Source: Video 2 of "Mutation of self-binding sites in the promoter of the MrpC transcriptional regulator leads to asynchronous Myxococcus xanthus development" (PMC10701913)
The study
The bacterium Myxococcus xanthus runs a multicellular developmental program when starved. The authors study MrpC, a transcription regulator of this program that binds its own promoter, and ask what its self-binding sites do during development.

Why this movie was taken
To film development of the P_MUT-mrpC strain, a strain DZ2 mrpC deletion with mrpC supplied at the attB site from a promoter lacking MrpC binding site 5 and with substitutions in site 1. Movie S1 is the matching strain with the wild-type promoter. Cells grew as a layer on the bottom of a 96-well plate, under liquid; growth medium was then replaced by starvation buffer. Single panel, greyscale transmitted-light view of the well centre in a plate reader at 32°C, no fluorescent marker. One image every 30 min, 0 to 72 h after starvation (145 frames); clock printed lower left. Scale bar 250 µm.

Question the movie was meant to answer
How does the cell layer reorganise over 72 h of starvation, when do multicellular structures appear, and how do they behave afterwards?

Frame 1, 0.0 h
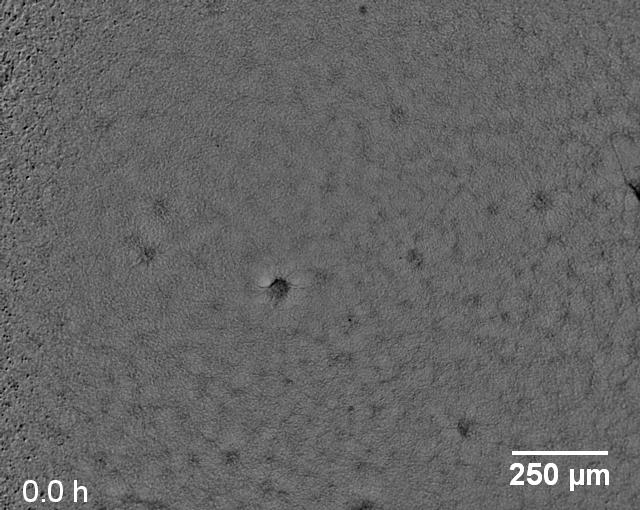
The cells have just lost their nutrients and still lie as an almost continuous mat on the well floor, not yet rearranged by development. *Myxococcus xanthus* is a rod-shaped bacterium a few micrometres long that glides over surfaces using type IV pili and a second, adhesion-based motor. In earlier work, starvation raises (p)ppGpp, cells exchange signals, and MrpC accumulates. MrpC, with FruA, then drives genes for aggregation and sporulation. Cells stream into mounds that become fruiting bodies, where some turn into spores, while many others lyse or remain outside as peripheral rods.

MrpC also binds its own promoter, and other work indicates that this restrains its expression, partly by competing with the activator MrpB. Here two of those sites are altered, so the movie tests whether timing, size or stability of the aggregates depends on this self-control. MrpC itself is not visible.

At 0 h the mat is finely textured, with small gaps along one side, where cover is probably less even. A few scattered dark clumps, the largest about 50 µm wide with fine strands or creases radiating from it, already exist. They most likely formed during growth or the buffer exchange, since starvation has had no time to build fruiting bodies.

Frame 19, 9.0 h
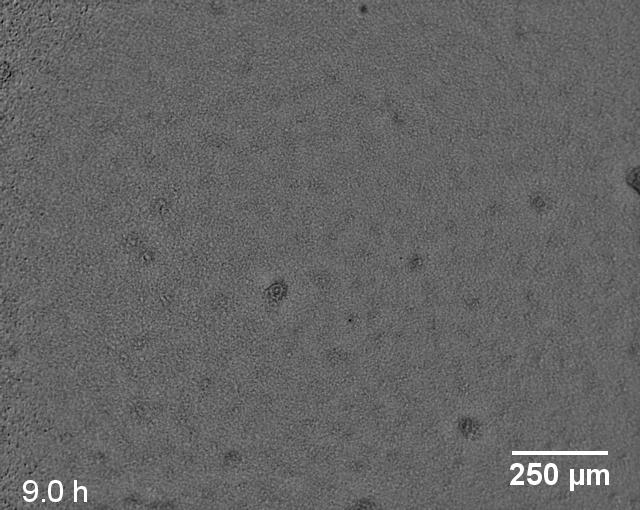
The starving cells spend these nine hours levelling their mat rather than gathering, and no new mounds have formed. Small dark patches, which look more distinct at 1.5 h, mostly fade by 3 to 4.5 h, and the gaps along the thinner side become less conspicuous. Cells gliding out of thicker spots and into bare ones would explain this, although focus varies between frames and may exaggerate the smoothing.

The largest clump loses its radiating strands by about 3 h and becomes rounder. Those strands were probably cells and sticky matrix stretched during growth or the buffer exchange, then relaxing. The older clumps stay in place without steady growth, which supports the view that they predate development.

Below what we can see, cells are probably making the (p)ppGpp response, exchanging signals and accumulating MrpC. Even with its self-binding sites altered, this strain does not aggregate within 9 h.

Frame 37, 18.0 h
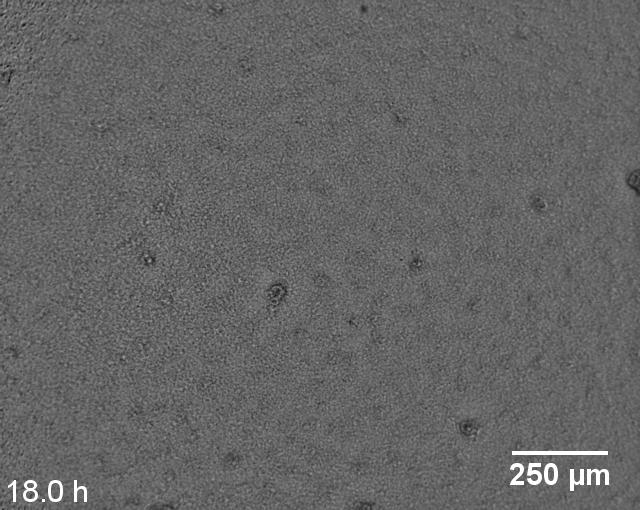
The starving cells still hold a flat mat at 18 h, with no new mounds and no streams feeding the old clumps. Those clumps keep their positions and roughly their size, with only small fluctuations in outline. They are therefore not acting as seeds for fruiting bodies so far, in line with an origin before starvation.

The one slow change is at the thinner side, where the pitted zone shrinks from most of that border to mainly its upper corner. Gliding cells probably keep filling the gaps, although slight field shifts and focus changes limit how far this can be read.

A long quiet phase is normal in submerged culture, where other work finds aggregation only after many hours of regulator build-up. MrpC and FruA have probably not yet driven enough cells to reverse less often and gather. Altered MrpC self-binding thus does not trigger visible aggregation by 18 h, but this movie alone cannot show whether timing differs from the wild-type promoter.

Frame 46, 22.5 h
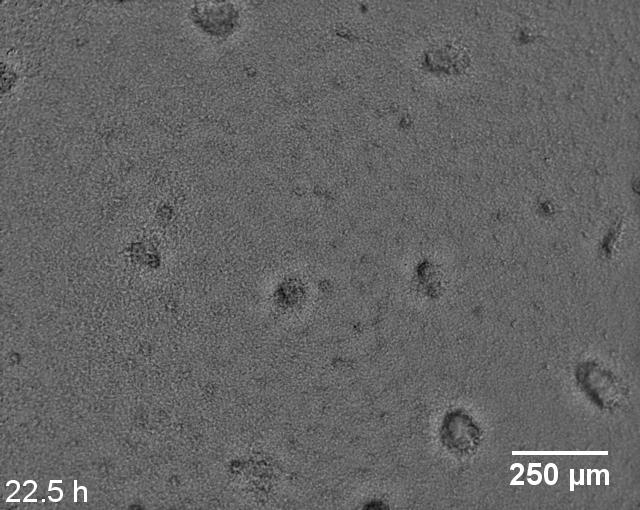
The starving cells have switched from a flat mat to aggregation. The mat stays quiet until about 20 h; by 21 h mounds begin to swell near the thicker-looking, opposite side from the pitted border, and by 22.5 h roughly ten are scattered across the field, the larger ones about 100-150 µm long. Such synchrony suggests that many cells crossed a regulatory threshold together, probably as MrpC and FruA activity and contact-dependent C-signalling rose. In other work, cells then reverse less often on the way to a mound and slow or stay once inside. No distinct streams are resolved, so recruitment is probably local.

The mounds are still irregular, some ring- or crescent-shaped with paler centres, consistent with unfinished, shallow cell layers rather than mature fruiting bodies.

My earlier doubt about old clumps as seeds needs correcting: several now enlarge into mounds. Yet one stays small, another at the edge fades, and other mounds arise on plain mat, so a clump is neither necessary nor sufficient.

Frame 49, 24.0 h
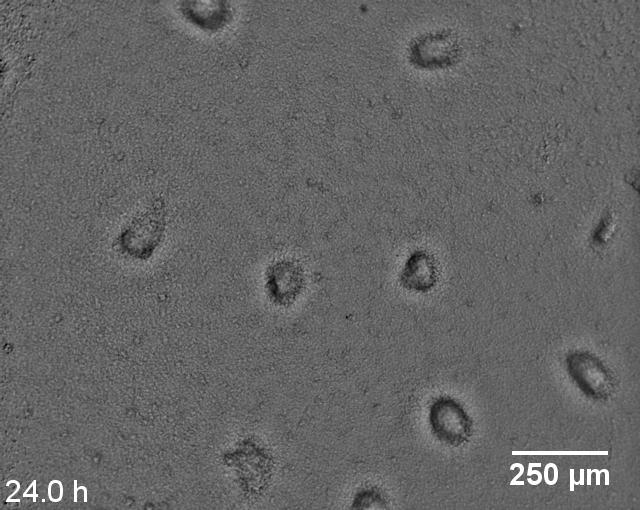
The aggregating cells are now consolidating the mounds they began, rather than starting many more. Around the centre, a two-part mound closes into one ring by about 23.5 h, and nearby two neighbouring clumps become joined by 23.5 h into a single teardrop-shaped mound by 24 h. The more advanced mounds keep a length of roughly 100-150 µm while their ragged rims become smooth and dark, suggesting cells are packing in and stacking higher. Other work links this to slowed, less-reversing cells held together by contacts and matrix. One patch near the lower border remains loose, so the mounds mature at different rates.

Several small clumps between mounds fade, perhaps as their cells disperse or join neighbours, though no transfer is resolved.

Pale centres persist as rims smooth, so my reading of them as a sign of shallow, unfinished layers looks weak; a domed mound focusing light could also produce them.

The pitting at the thin corner is no stronger at 24 h than at 22.5 h, so there is no sign that the mat there is being emptied to feed the mounds.

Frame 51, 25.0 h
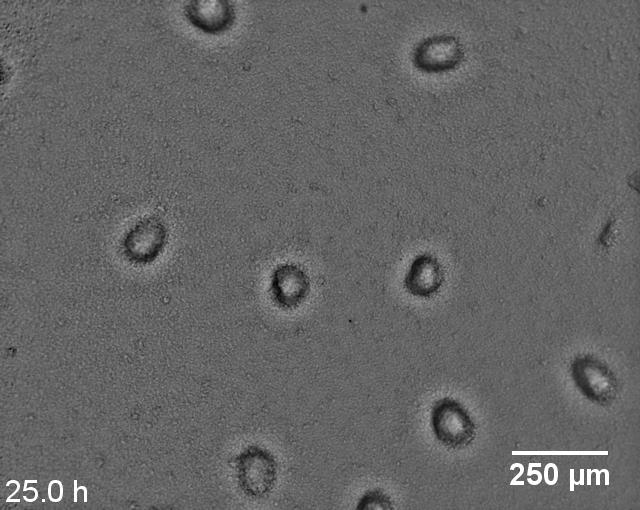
The lagging aggregates are catching up as their cells pull loose margins inward. The teardrop-shaped mound loses its tail over the hour, shortening from roughly 150 to 120 µm into a compact oval, and the loose patch near the lower border draws into a smaller ring with a still-ragged rim. Elsewhere the mounds mainly gain smoother, darker rims, with no new ones starting.

Gliding cells can cover a few micrometres per minute, so the retreat of some 35 µm is easily within reach. Its pace probably reflects collective rearrangement: cells keep contact with neighbours and matrix, move inward and stack, giving the mound something like a surface tension that rounds it. Dispersal of some tail cells into the mat is also possible.

Centres brighten as mounds compact, favouring the domed-lens reading over hollow middles. Meanwhile a small aggregate near the thicker side shrinks and faint clumps between mounds fade, so small groups are probably losing cells, though their destination is not resolved.

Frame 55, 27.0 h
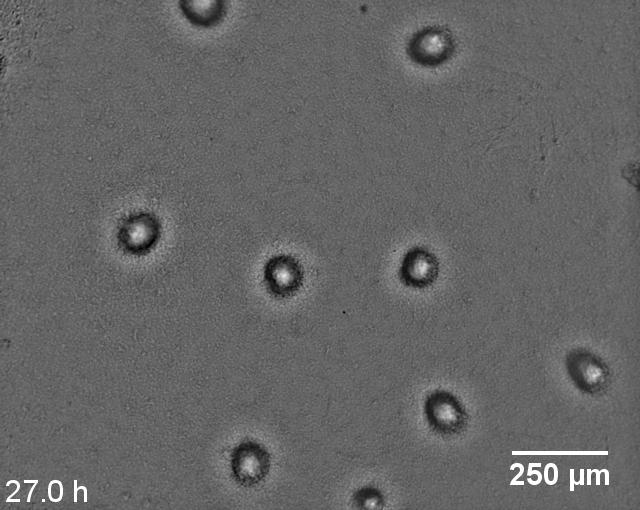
The aggregating cells keep building the larger mounds upward while the smallest aggregate fails. The lagging mound near the lower border gains a continuous dark rim by about 26 h. Oval mounds become rounder, to roughly 100-120 µm across, and their bright centres tighten. As footprints shrink slightly rather than spread, cells are probably stacking into steeper domes that focus light; height itself is not measured.

The small aggregate near the thicker side fades by 25.5 h and is gone by 26 h, without a visible bridge to a neighbour, so its cells most likely glided back into the mat. In other work, small aggregates often disperse while large ones persist, mainly because cells near small aggregates travel longer when heading away from them (PMC10654071).

Fine creases that become visible on that side from about 26 h should not be read as aligned cells or matrix: the matching wild-type well shows the same pattern in the same place, so it is a fixed mark. No new mounds start, so the initiation phase appears to be over for now.

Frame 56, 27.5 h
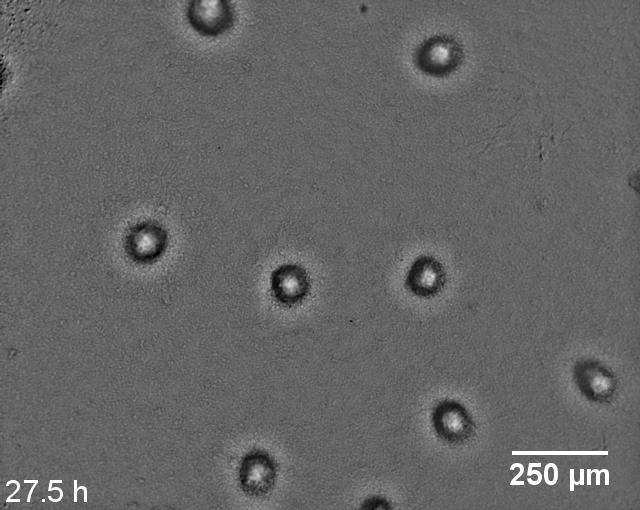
The aggregated cells hold their mounds almost unchanged over this half hour. Every mound shifts together by about 30 µm, so the field moved rather than the aggregates, and the mounds keep their spacing. The shared step therefore says nothing about motility.

Mounds stay about 100-120 µm across with dark rims and bright centres. The rims of the two mounds nearest the centre of the field and their neighbour on the thinner side look marginally more even, but no more than focus could produce. Rapid compaction has thus slowed. Cells may still be gliding within the mounds, with contacts and matrix keeping the whole in place, but single cells are not resolved.

No mound starts, fuses or disperses. The fine creases near the thicker side stay put while the mounds shift, which shows that they do not belong to the cell layer and cannot be recruitment streams.

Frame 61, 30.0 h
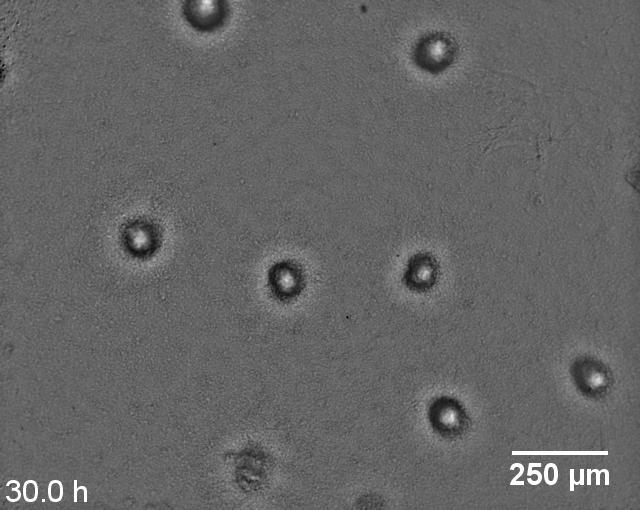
Two aggregates near the lower border are now coming apart while the other mounds hold. The one cut by the border loses its dark rim by about 28.5 h. Its neighbour, a mound of over 100 µm and probably the one that matured late, weakens from 28 to 28.5 h, loses rim and bright centre through 29.5 h, and by 30 h is a loose, granular patch. Adjacent mounds stay crisp, so focus is not the cause.

The patch keeps roughly its footprint as the dome disappears, suggesting that cells descend and glide off into the mat, where they leave no visible streams; lysis could contribute. Probably too few cells had stopped moving or begun sporulating to lock this mound in place.

This corrects my emphasis on small size: a full-sized mound can fail too. Other work sees some dispersal in wild-type development, so this field alone cannot pin it on altered MrpC self-binding. The mound right of centre also narrows slightly, through compaction or cell loss.

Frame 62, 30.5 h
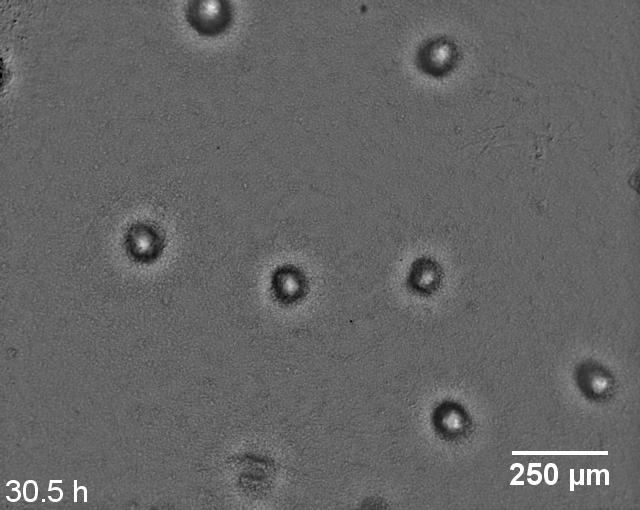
The failed mound near the lower border keeps dismantling while the other aggregates hold. In half an hour its granular patch thins to a few short, dark bands over a paler footprint, still about 100 µm across. Cells are therefore being lost across the whole patch rather than peeling from one side. The bands may be remaining ridges of aligned cells or matrix. Most of the cells probably glide back into the mat, but no outward stream is visible and lysis is not excluded.

The surviving mounds keep their dark rims, bright centres and spacing; the whole field shifts together, so they have not migrated. The mound right of centre has a slightly paler, grainier rim but no clear further narrowing, too little to call cell loss. Persistence and collapse side by side, in mounds sharing the same promoter and buffer, point to local differences, such as cell number or the fraction already immobilised. No new mound forms from the released cells.

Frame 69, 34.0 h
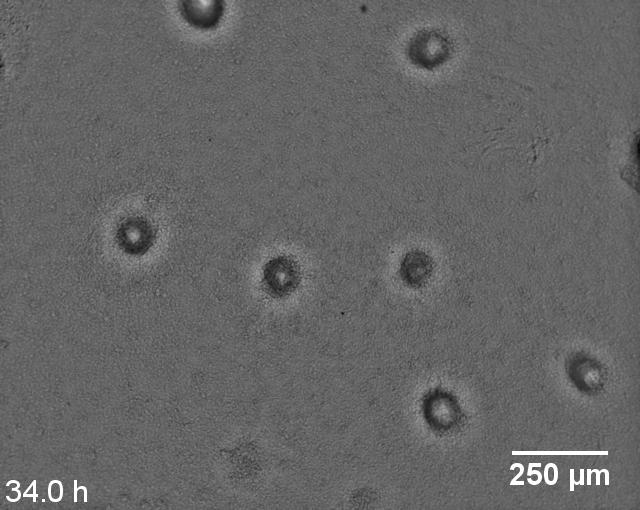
The standing mounds are now changing internally, probably because cells are loosening and leaving. The mound right of centre goes furthest: its bright centre shrinks and breaks up from about 31 h, and by 34 h it is a grey, granular disc still roughly 85-90 µm wide. The mound nearest the centre follows with a grainier rim and smaller bright spot, while the one near the lower border dims mainly after 33 h. Such staggered timing argues against focus alone.

Losing the dome's lens effect while keeping the footprint resembles the start of the earlier collapse, so flattening is likely. However, rods turning into round, light-scattering spores could also darken a mound, and single cells are not resolved. The grainy rim I discounted at 30.5 h now looks like an early sign of this change.

The failed mound loses its dark bands by 31 h and fades to a faint granular trace, showing slow clearance without rebuilding. No new mound starts within the field.

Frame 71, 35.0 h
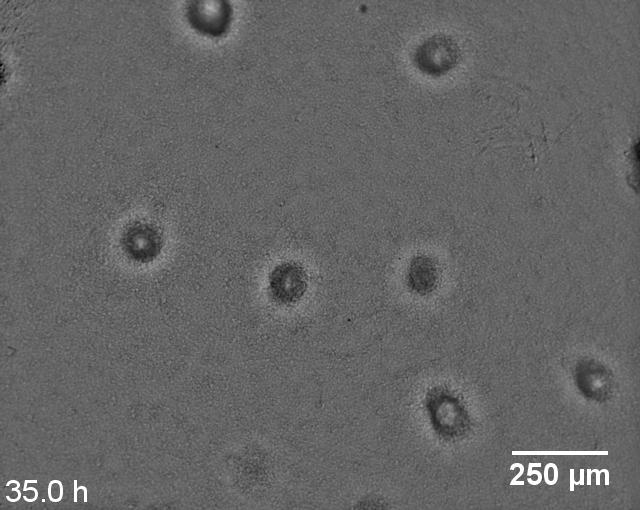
The mounds keep losing their domed form, but not all in the same way. The one right of centre loses its last bright spot by 34.5 h and becomes an evenly dark, granular oval, slightly narrower at about 80 µm. Its edge stays fairly compact instead of breaking into loose bands as in the earlier failed mound. Cells may be leaving while a core persists, or spores may be accumulating; its fate will help decide.

By contrast, the intact mound near the lower border stays smooth until 34.5 h, then stretches from about 120 to 140 µm and gains a ragged, grainy rim by 35 h. This looks more like motile cells loosening from their neighbours and pushing the margin outward. The central mound's bright spot shrinks to a slit, while the mound cut by the upper border stays crisp, so the loss remains staggered.

At the thicker-side border a dark mass of cells, not there at 33 h, now stands beside the old clump, so cells outside the field may also be on the move. The failed mound's trace thins further, without regrowth.

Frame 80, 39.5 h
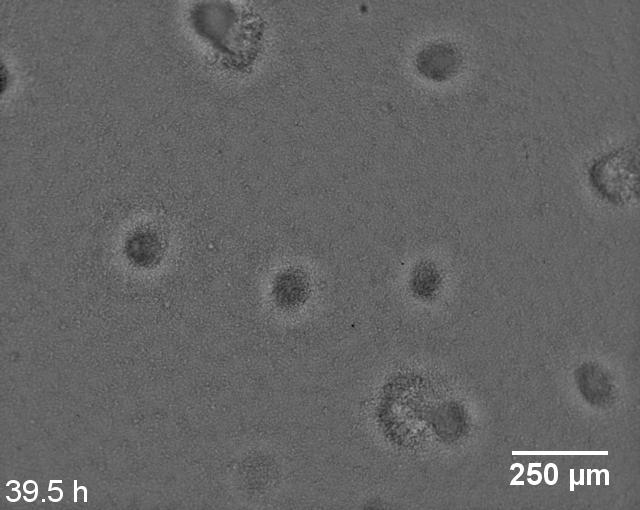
The aggregated cells are separating into a group that stays and a group that leaves. The mound that stretched at 35 h has split by 36 h into a smooth, stationary disc about 100 µm wide and a granular crescent. The crescent's dark outer rim advances roughly 130 µm by 39.5 h, then loosens. Its coherent, one-sided advance fits still-motile cells moving as a swarm better than lysis. The disc probably holds cells that are immobilised or sporulating. The mound at the upper border bulges on one side at 36 h and sheds a similar granular lobe from about 37 h, and the mass at the thicker-side border opens into a rimmed, granular ring that spreads into the field.

Elsewhere, mounds lose their last bright spots by about 38 h yet stay compact, including the one right of centre. This weakens my reading of dimming as the start of collapse; a spore-filling core now seems likelier, though spores are not resolved. Cells leave three separate mounds or masses within about two hours, which suggests a shared developmental stage rather than local damage. Altered MrpC self-binding might let cell fates fall out of step, but that needs the wild-type comparison.

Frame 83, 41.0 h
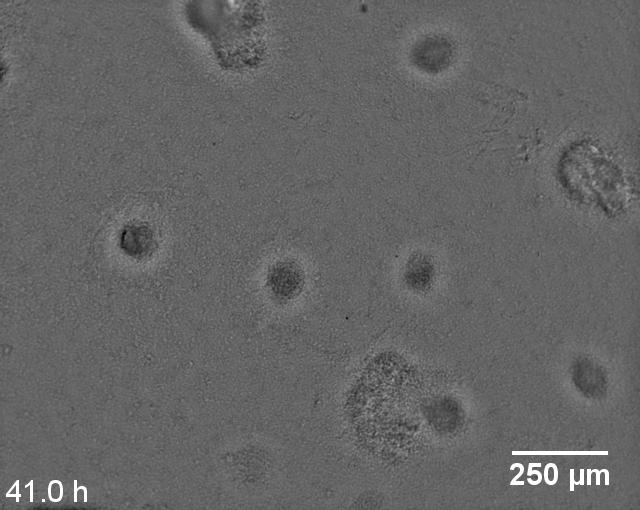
The departing cells keep spreading while the cores they left stay put. Relative to the mat, the crescent's outer front advances about another 50 µm and its flanks also widen, making a patch nearly 300 µm long beside the stationary disc. That is under 1 µm per minute, slower than single cells can glide, so contacts and matrix probably restrain the group.

The dark rim sharpens again by 40 to 40.5 h, with arcs inside, then breaks into even grains by 41 h. The loosening at 39.5 h was therefore temporary. Cells probably pile up at the front, then thin out; the arcs could be density ridges, but half-hour sampling cannot show whether they travel.

The patch on the thicker side also advances about 60 µm, as a rimmed oval now almost wholly in view, suggesting a travelling group. The upper lobe barely advances. A dark line at the edge of the thinner-side mound cannot safely be assigned to its cells, because a fixed arc-shaped mark lies at that place in the wild-type well too. The other compact mounds hold.

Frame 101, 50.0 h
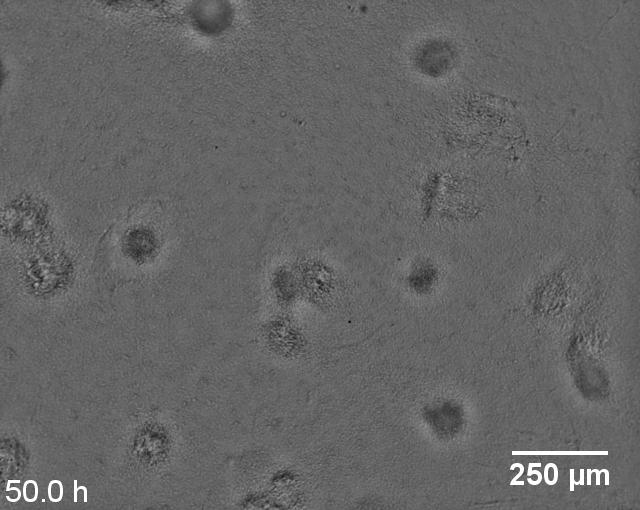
The cells that left the mounds now behave as cohesive travelling groups, while the compact cores stay put. The crescent bends away from its disc by 42.5 h and breaks in two by 44 h; the upper part splits again by 47 h, and one fragment lies against the central mound at 50 h. The thicker-side patch also divides and travels nearly 400 µm in nine hours, about 0.7 µm per minute. Patches enter from opposite borders, so currents or field drift cannot explain the motion; collective gliding can, with contacts and matrix holding each group together until it outstretches them. The grainy texture at 41 h therefore did not mean the group was dissolving.

A second thicker-side group reaches the lower mound by 48.5 h; by 50 h a granular lobe adjoins that mound and a separate patch remains, but exchange of cells is not resolved. Stationary cores probably hold sporulating cells, and travelling groups may be cells that remain motile because altered MrpC self-control desynchronises fates. The wild-type comparison must test this.

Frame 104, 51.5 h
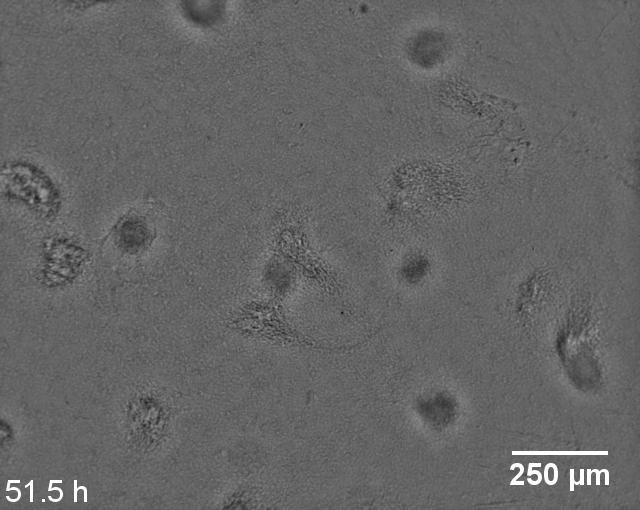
The travelling groups now switch rapidly between compact and stretched shapes while the cores hold still. Of the two groups at the central mound, the upper lengthens along its flank from about 130 to 250 µm, mostly after 50.5 h, and the lower fans out sideways by 51.5 h. The mound itself neither grows nor moves, so there is no sign that it absorbs them; it may act as an obstacle.

The lower group's tip lies over a faint arc already present at 50 h. The arc is no evidence of a slime or matrix trail, since the matching wild-type well shows the same arc in the same place with no cells near it.

On the thicker side, a loose patch and the lobe beside the lower mound tighten by 50.5 h, then stretch by 51.5 h, whereas a group from the thinner side loosens at 51 h and regains a dark rim. This opposite timing argues against focus. It also corrects my view that stretching leads to breakage: often it is reversible, probably as motile cells realign and repack.

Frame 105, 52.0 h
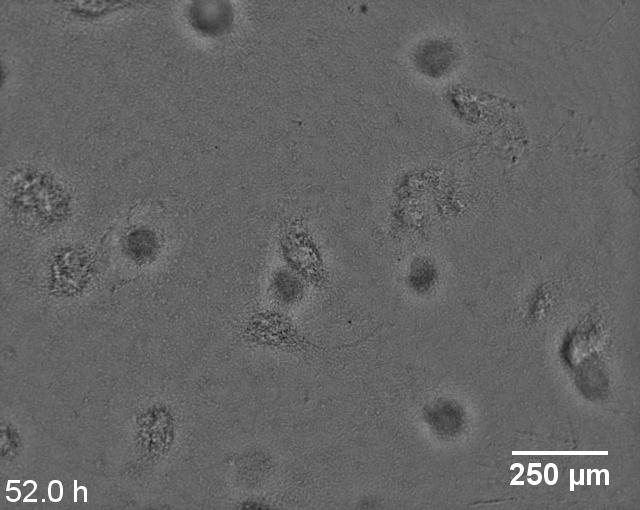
Several travelling groups draw their cells back together within half an hour, so the stretching seen at 51.5 h was temporary for them. The upper group at the central mound shortens from about 250 to 190 µm and regains a darker rim. Its end farther along the mound's flank withdraws by some 70 µm after allowing for the shared field shift. At roughly 2 µm per minute this is within gliding speed, so motile cells probably reverse and repack while contacts and matrix hold them together. The lower group narrows too, keeping only a thin tail on one side.

On the thicker side, the lobe beside the lower mound also tightens, and the loose patch next to it shrinks, by compaction or cell loss. In contrast, the group from the thinner side loses its rim, and the one above the mound right of centre opens a gap. This asynchrony suggests that each group cycles on its own. The cores stay fixed and unchanged, with no visible uptake of cells.

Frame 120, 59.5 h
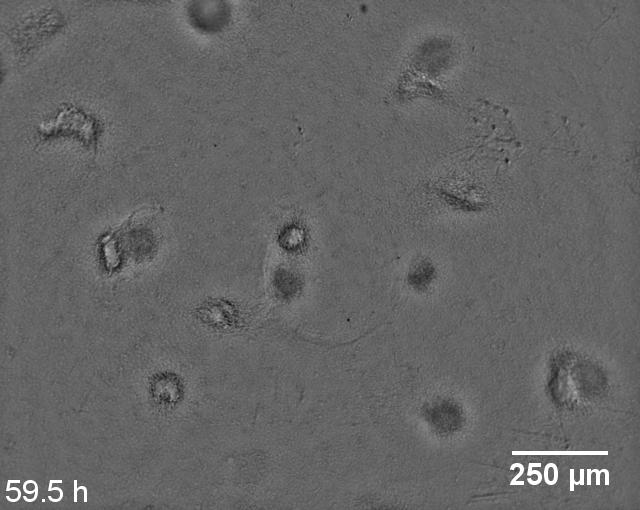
The travelling groups now pulse repeatedly, and their pulses come into step. They are compact at about 53.5, 55, 56.5, 58 and 59.5 h and stretched in between, at 54.5, 56, 57.5 and 59 h, so one cycle lasts roughly 1.5 h. From about 56 h groups several hundred micrometres apart loosen and tighten almost together, which qualifies my suggestion that each cycles on its own. The upper group at the central mound swings from about 200 µm long at 56 h to a dark-rimmed dome of some 80 µm at 59.5 h. The unchanged cores rule out focus. Single cells in other work reverse about every 8 min (PMC3459850), so a pulse is not one reversal; it probably reflects collective alignment and repacking, paced by a shared cue or by coupling through the mat.

A group reaches the thinner-side mound by 54.5 h, blurs its margin when stretched, then tightens into a strip beside it, with no sign of absorption. Near the upper border, another group withdraws toward a mound. The granules it uncovers are a fixed mark, present before it arrived, so they are not matrix or stranded cells. Because each compaction reverses, compaction need not mean commitment to sporulation.

